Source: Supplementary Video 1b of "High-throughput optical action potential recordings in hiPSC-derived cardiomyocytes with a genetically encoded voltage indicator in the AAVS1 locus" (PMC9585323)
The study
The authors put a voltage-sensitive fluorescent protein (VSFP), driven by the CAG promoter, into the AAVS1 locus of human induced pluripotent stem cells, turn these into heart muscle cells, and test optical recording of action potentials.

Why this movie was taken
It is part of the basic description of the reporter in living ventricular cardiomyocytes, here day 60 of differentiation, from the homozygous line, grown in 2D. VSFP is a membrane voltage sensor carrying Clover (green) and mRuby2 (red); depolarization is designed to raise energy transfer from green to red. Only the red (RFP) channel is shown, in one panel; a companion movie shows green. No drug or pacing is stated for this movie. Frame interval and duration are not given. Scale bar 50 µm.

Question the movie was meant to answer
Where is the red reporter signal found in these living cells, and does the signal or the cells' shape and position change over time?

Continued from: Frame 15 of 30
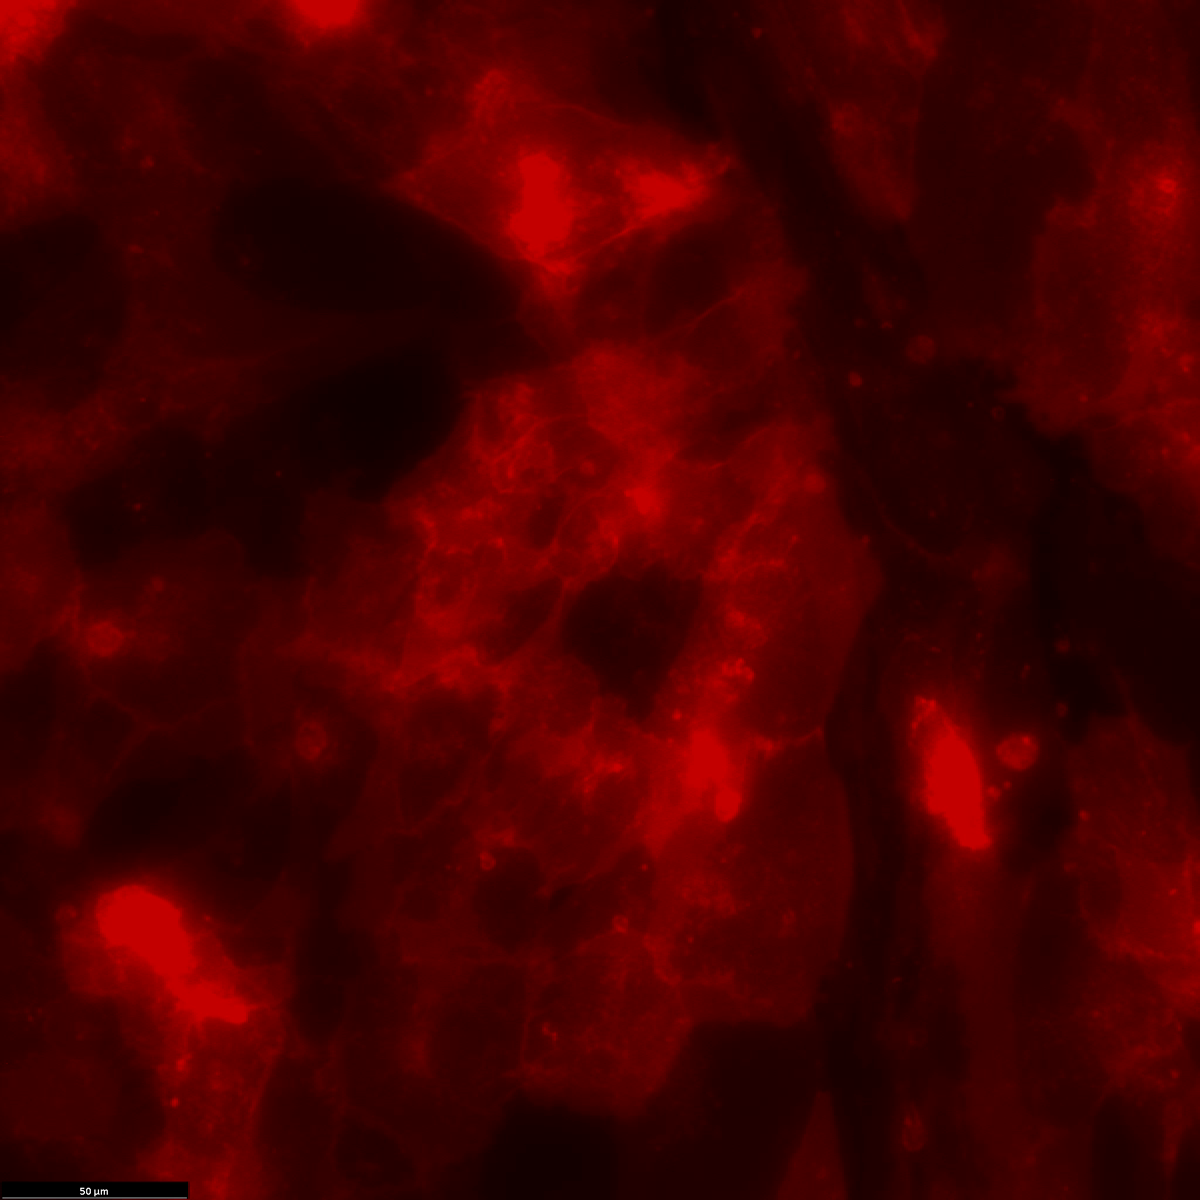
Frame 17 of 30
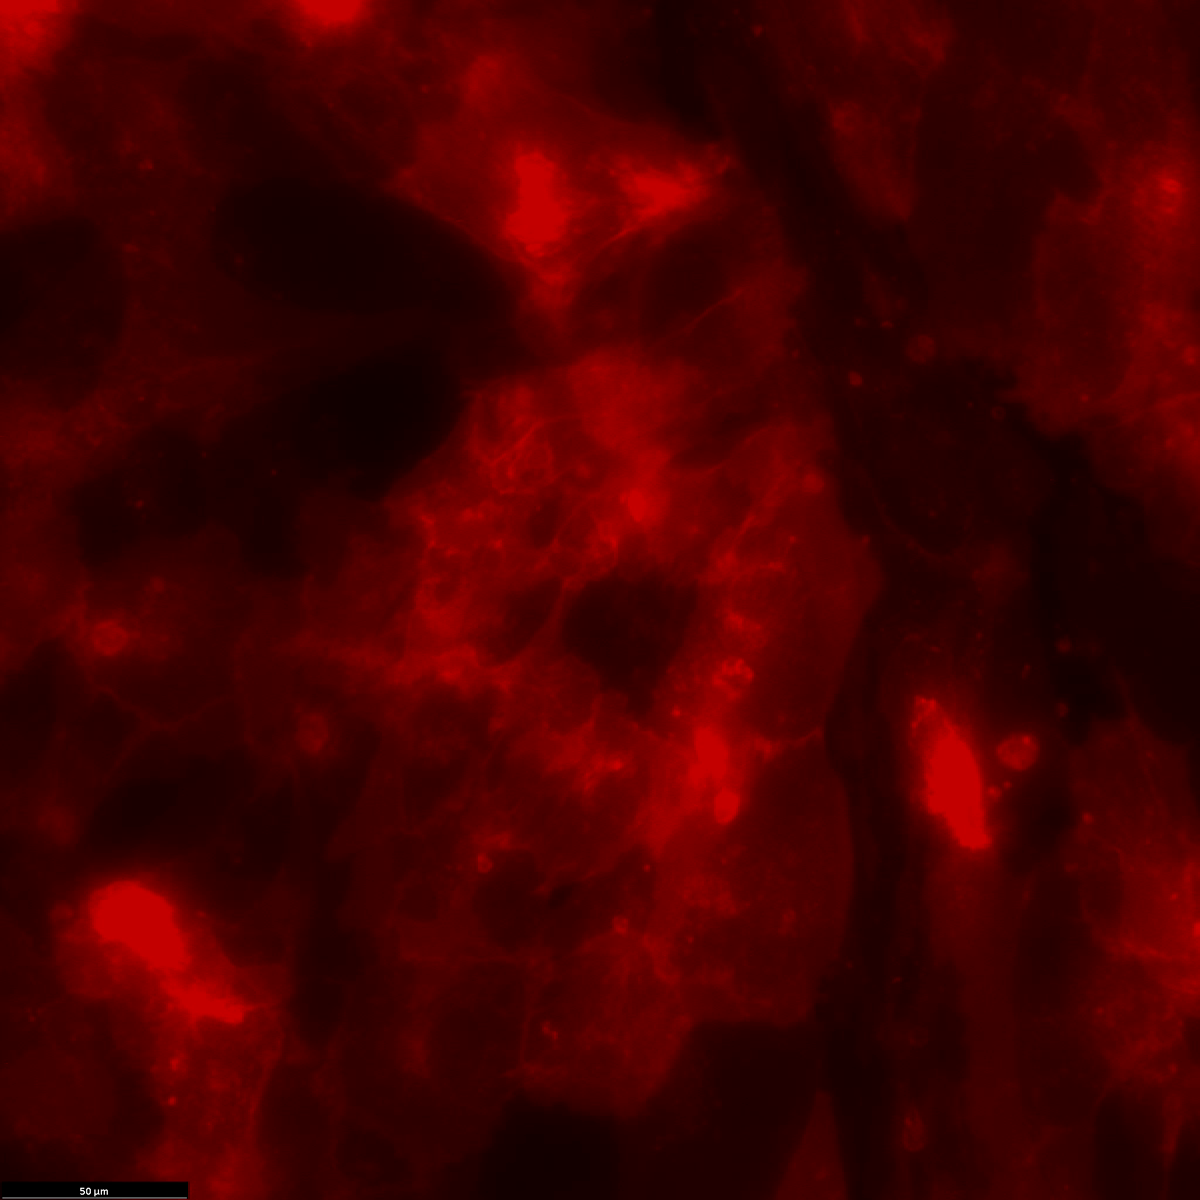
The sheet is contracting again, and this time the deformation appears in two steps. The very bright cell on the flank has shifted about 1 µm outward in frame 16 and about 2 µm in frame 17. The flank ring that moves the opposite way has already covered 1.1 of its 1.3 µm in frame 16, while the tissue at the far end of the bright pair has not moved and only jumps, by about 4 µm, in frame 17. The far sheet moves about 0.6 µm and then 1–2 µm away from the dark strip, and the compact cell and strip stay put. This recurring pattern on both sides strengthens the case for linked beating without proving electrical coupling.

The partial shift in frame 16 is probably early shortening, with the flank leading, as rising calcium recruits cross-bridges. It is unlike the partial shapes in frames 2 and 7, where this flank ring was at rest while the bright cell was displaced. Parts of two separate beats remain possible.

In the bright pair, fine texture blurs in frame 16, as expected if cells move quickly during the exposure, then partly returns at the tip in frame 17 as the saturated area narrows with stretch. Neither change needs an mRuby2 voltage response.

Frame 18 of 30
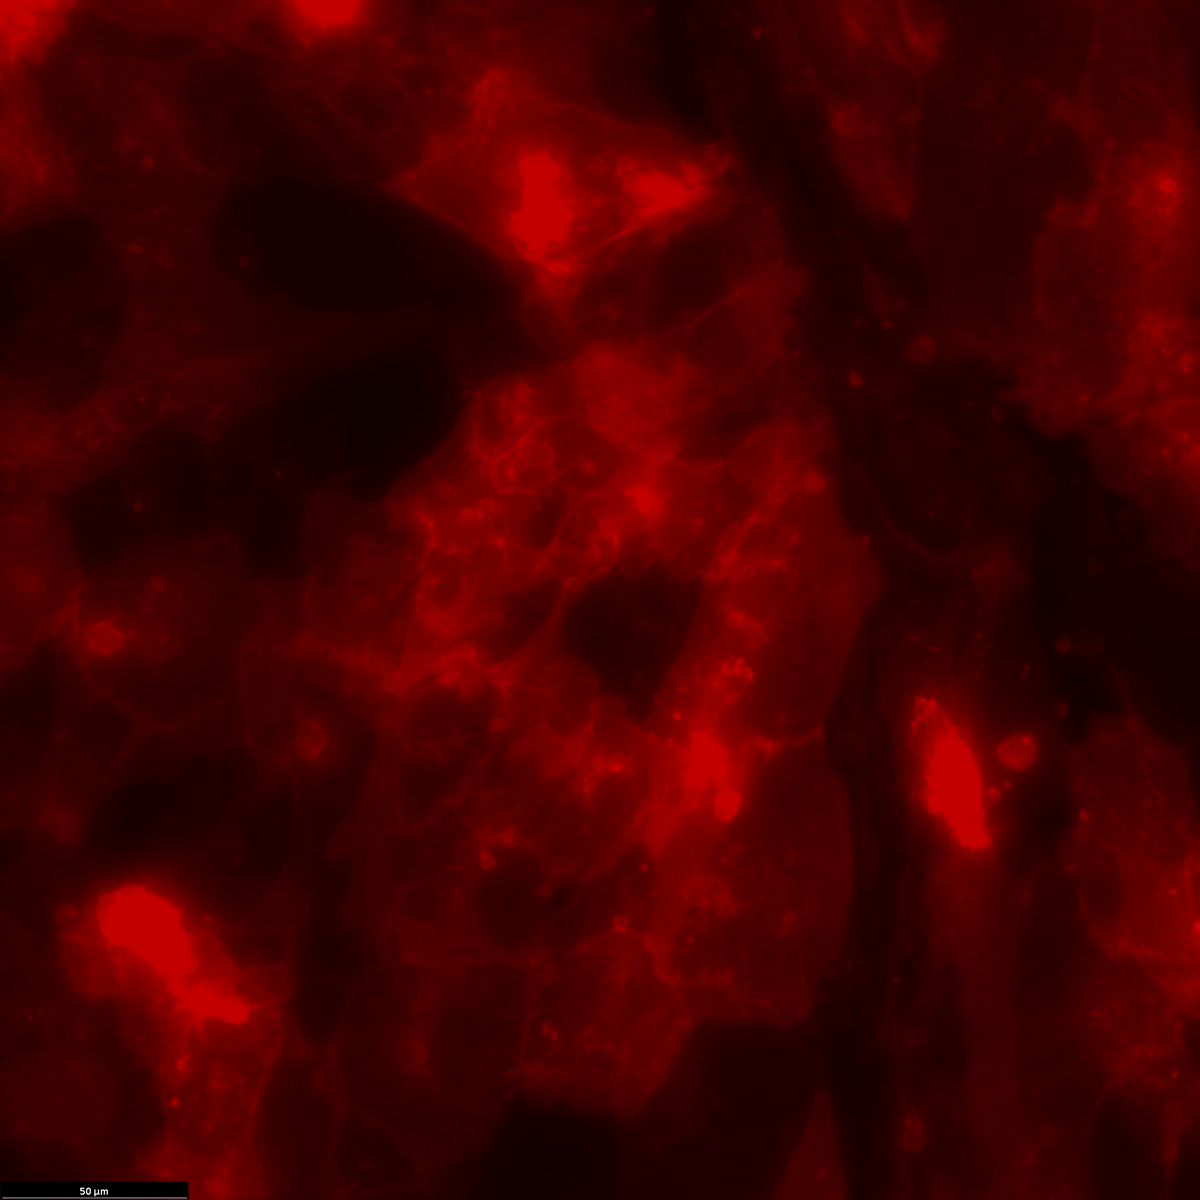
The sheet is relaxing once more, and both sides recoil within a single frame interval. The very bright cell on the flank moves about 2 µm back inward as the flank ring moves 1.3 µm the other way. The far sheet moves about 1–2 µm toward the dark strip, while the compact cell and strip stay put. Calcium removal and cross-bridge detachment probably let stretched tissue restore this layout, as before.

Deformation seemed to take two intervals but recoil takes only one. Cardiomyocytes usually shorten faster than they relax, so this more likely reflects when the frames sampled the beats than a slow contraction. Frame 16's flank-first pattern still looks like early shortening, but it need not belong to the same beat as frame 17.

VSFP-marked borders sharpen along the bright pair and among the central cells, and the pair's saturated area broadens as its ends come back together. mRuby2 should dim on repolarization if it responds at all, so recoil from stretch with return to focus remains the better explanation.

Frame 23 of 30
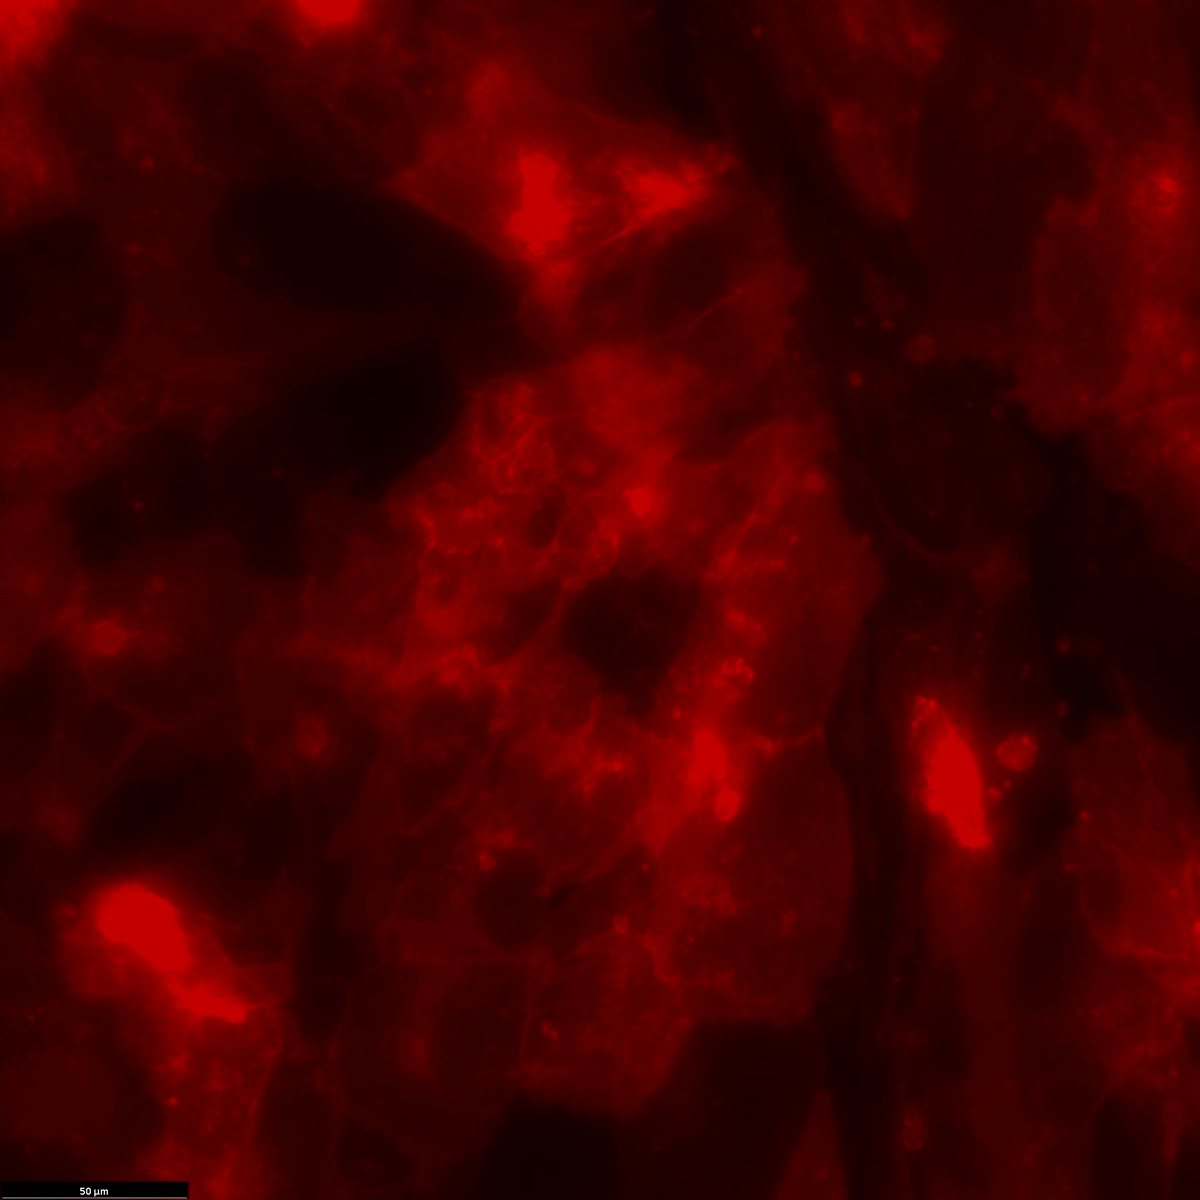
The culture beats again in frame 20, recoils by frame 21, rests through frame 22 and is slightly displaced again in frame 23. The very bright cell on the flank moves about 2 µm outward in frame 20 but only about 0.4 µm in frame 23. In frame 23 the flank ring has already moved 0.7 µm, about half its usual course, toward the central cells, and the far sheet has shifted by about 0.3 µm in its usual direction, while the compact cell stays put. The flank therefore leads again, as in frame 16, and both sides are moving. Each pull probably follows an action potential and calcium release, with frame 23 catching early shortening.

Displaced cells are three frames apart, as between frames 2 and 5, 7 and 10, and 17 and 20. That favours a fairly steady rhythm with some beats missed, although frame times are unknown.

In frame 23, fine VSFP-marked texture at the tip of the bright pair blurs strongly although it has moved only about 0.4 µm. Fast movement during the exposure explains this better than an mRuby2 voltage response. The grainy pool again keeps its pattern.

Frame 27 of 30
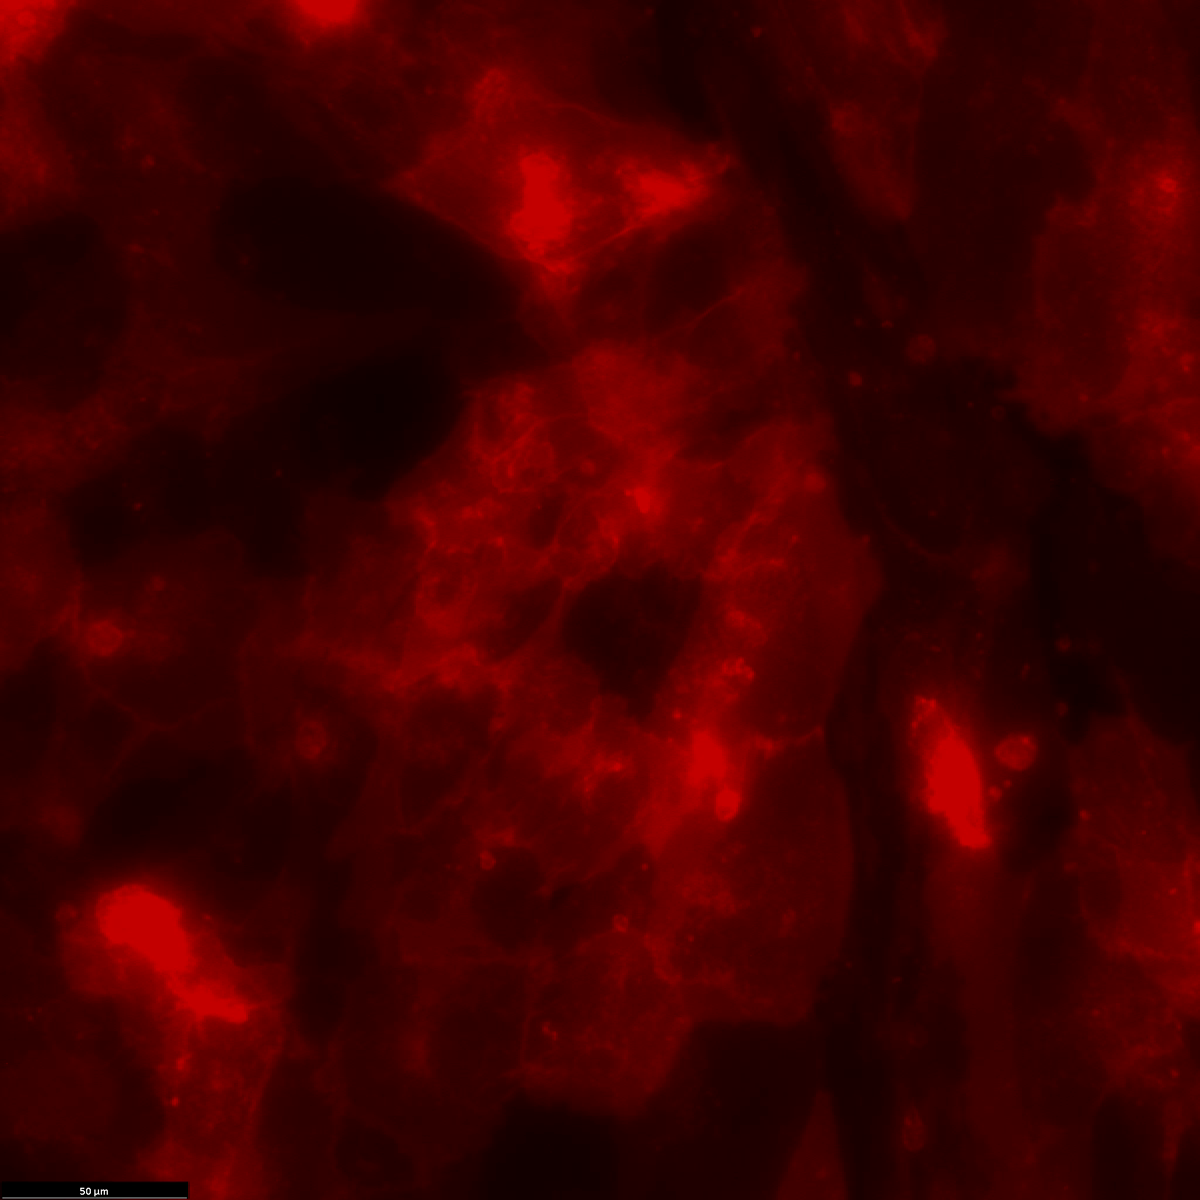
The sheet relaxes, contracts again and relaxes once more. The very bright cell on the flank recoils its last 0.4 µm by frame 24, lies about 1.1 µm outward in frame 25, and is back in its resting place in frames 26 and 27. In frame 25 the flank ring that led in frame 23 is at rest, the far sheet has almost no shift and the bright pair is barely stretched, while the compact cell stays put. This is the same partial shape as in frame 7, with the bright cell displaced after or without its neighbours. It probably catches a later part of relaxation. Frame 25 probably reflects a new action potential and calcium release, not one long contraction, because a relaxed frame separates it from frame 23.

Displaced frames are two apart, as they were between frames 5 and 7. Spacings of two and three frames fit a steady rhythm sampled too sparsely, so there is no sign that beating has quickened.

VSFP-marked borders along the bright pair blur slightly in frame 25 and are sharp again by frame 27, while saturated areas only continue their slow decline. That again favours movement or focus over an mRuby2 voltage response. The grainy pool keeps its pattern.

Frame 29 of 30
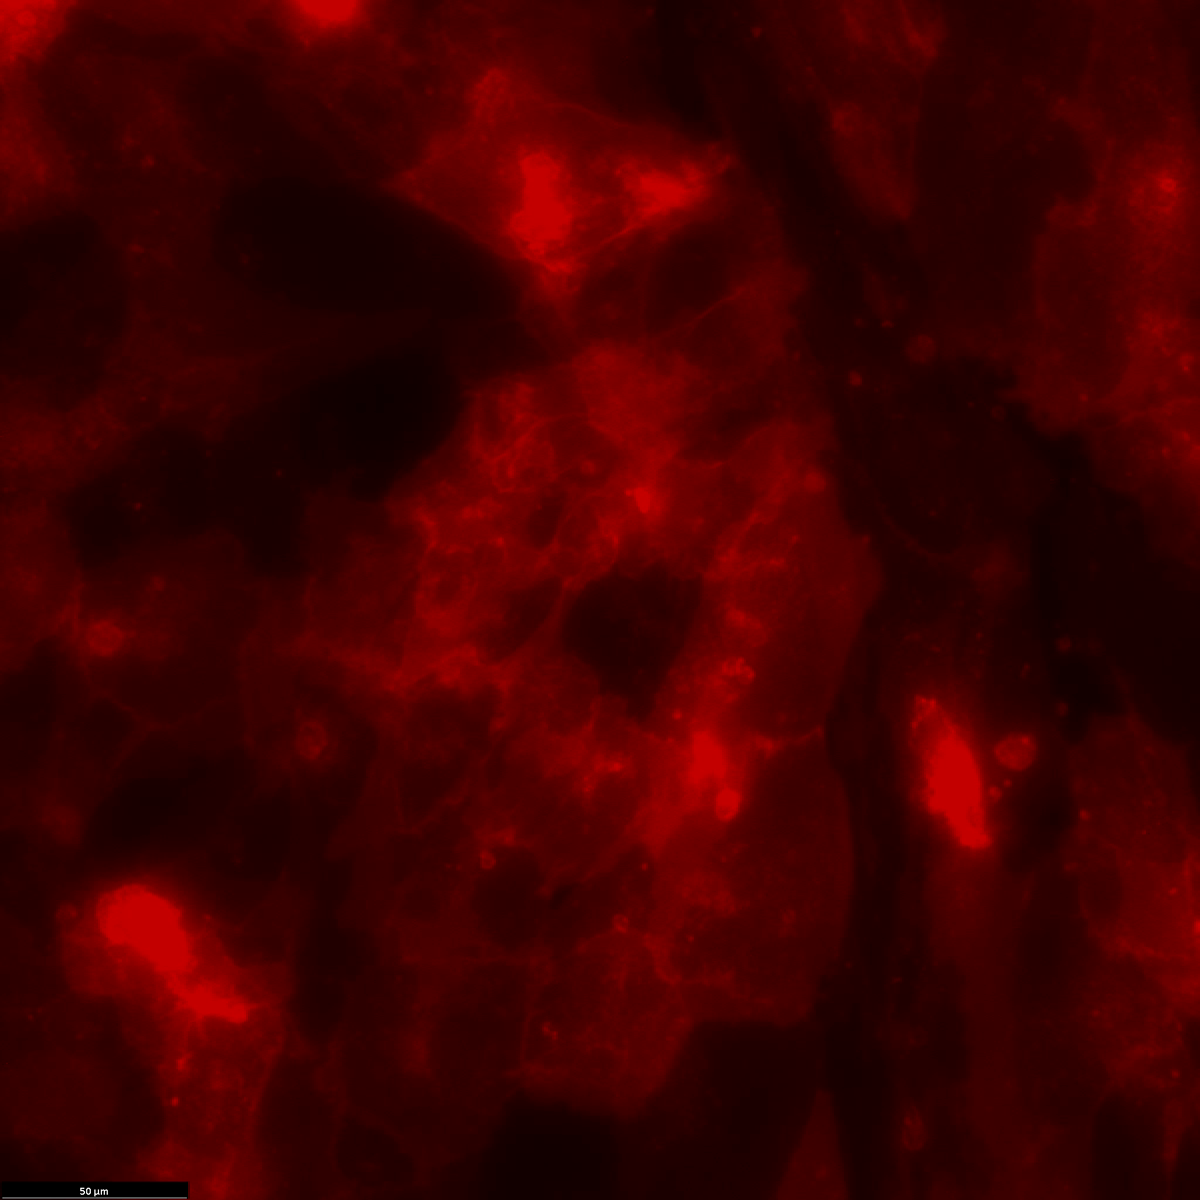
The culture beats once more and relaxes within this interval. In frame 28 the very bright cell on the flank is pulled about 2 µm outward while the flank ring moves 1.4 µm the other way, the bright pair is stretched by about 5 µm and the far sheet shifts by about 1 µm. All are back near rest in frame 29, and the compact cell beside the dark strip stays put. Probably another action potential released calcium and shortened the sarcomeres, and the same attachments then recoiled elastically.

Since frame 20, displaced cells have appeared three, two and three frames apart, the same spacing as in frames 2 to 10. A fairly steady rhythm, with one or more beats missed around frames 13 to 15, now looks more likely than irregular beating.

In the bright pair, VSFP-marked texture at the tip blurs in frame 28 and sharpens in frame 29. Its saturated area narrows by about a fifth and then largely recovers. Stretch with motion or focus blur again explains this better than mRuby2 voltage sensing, which should brighten the cells. The grainy pool keeps its pattern, so repeated beating moves the cells without visibly relocating the reporter.

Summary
These human ventricular cardiomyocytes form a beating sheet; no pacing is stated. In cardiomyocytes generally, an action potential admits calcium, which triggers further release from internal stores and shortens the sarcomeres. Calcium removal then lets cross-bridges detach and stretched tissue recoil. Only the mechanical result is clear here. Cells were displaced in frames 2, 5, 7, 10, 16–17, 20, 23, 25 and 28, with a trace in frame 12, and returned to the same layout between. Most moving cells shifted 1–3 µm, and tissue at one end of the bright pair up to about 4 µm. Spacings of two to three frames, with a pause at 13–15, fit a fairly steady rhythm with missed beats, but frame times are unknown.

VSFP marked thin cell borders and a grainy, probably partly intracellular pool, and this pattern persisted. The signal fell slowly, by about 14% from frame 1 to 29. Borders stayed sharp at rest, so photobleaching is likelier than focus drift. The culture stayed attached, without visible blebbing.

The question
The movie answers this partly. The mRuby2 signal lies along cell borders, consistent with surface membrane, and in a grainy pool within cells, with very uneven brightness between cells. Without membrane or organelle markers, those locations remain inferred.

Position and shape change reversibly with each beat. Local brightness changes too, but it follows deformation closely: signal falls where tissue stretches and rises where it crowds together. No field-wide mRuby2 response beyond about 0.6% remains. The companion Clover movie of the same field dims by about 2–4% in several displaced frames, including two with little movement, as expected if depolarization increases energy transfer. The two recordings catch different beat phases, so they cannot be compared frame by frame. The missing mRuby2 counterpart could mean that mRuby2 was excited directly, or that its change was too small.

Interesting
1. Cells carrying the reporter at the same locus differ greatly in brightness. Partial transgene silencing, reported for another CAG-driven sensor at AAVS1 (PMC7401084), cell thickness or rounding could explain this. The difference is clear; its cause is uncertain. Unsaturated confocal stacks with a membrane dye, plus sorting and transcript or methylation analysis, would test it.

2. The sheets on both sides of the dark strip move in the same frames during full pulls, while the strip and the compact cell stay still within about 0.2 µm. A mechanical pull across the strip is therefore unlikely, and shared excitation is favoured. In the Clover movie, dim, still tissue next to the compact cell darkens with the beat by about 2–5%, so it may be depolarizing without contracting. The compact cell hardly dims, but saturation may hide a response. Fast calcium imaging with gap-junction block or blebbistatin, plus troponin and viability staining, would test this.

3. The flank ring moves early in frames 16 and 23 but is at rest in frames 2, 7 and 25, when the very bright cell is still displaced. Parts of the sheet may therefore shorten and relax at different times. In the Clover movie the flank-first shape coincides with dimming and the other shape mostly does not, which supports early shortening and late relaxation. Faster imaging would settle the order.

4. Small VSFP-bearing rings on the moving sheet often travel farther than, or on different paths from, the tissue around them. They could be blebs, vesicles or debris attached at another height. Their identity is a guess; annexin V, lysosomal dyes and z-stacks would distinguish these.

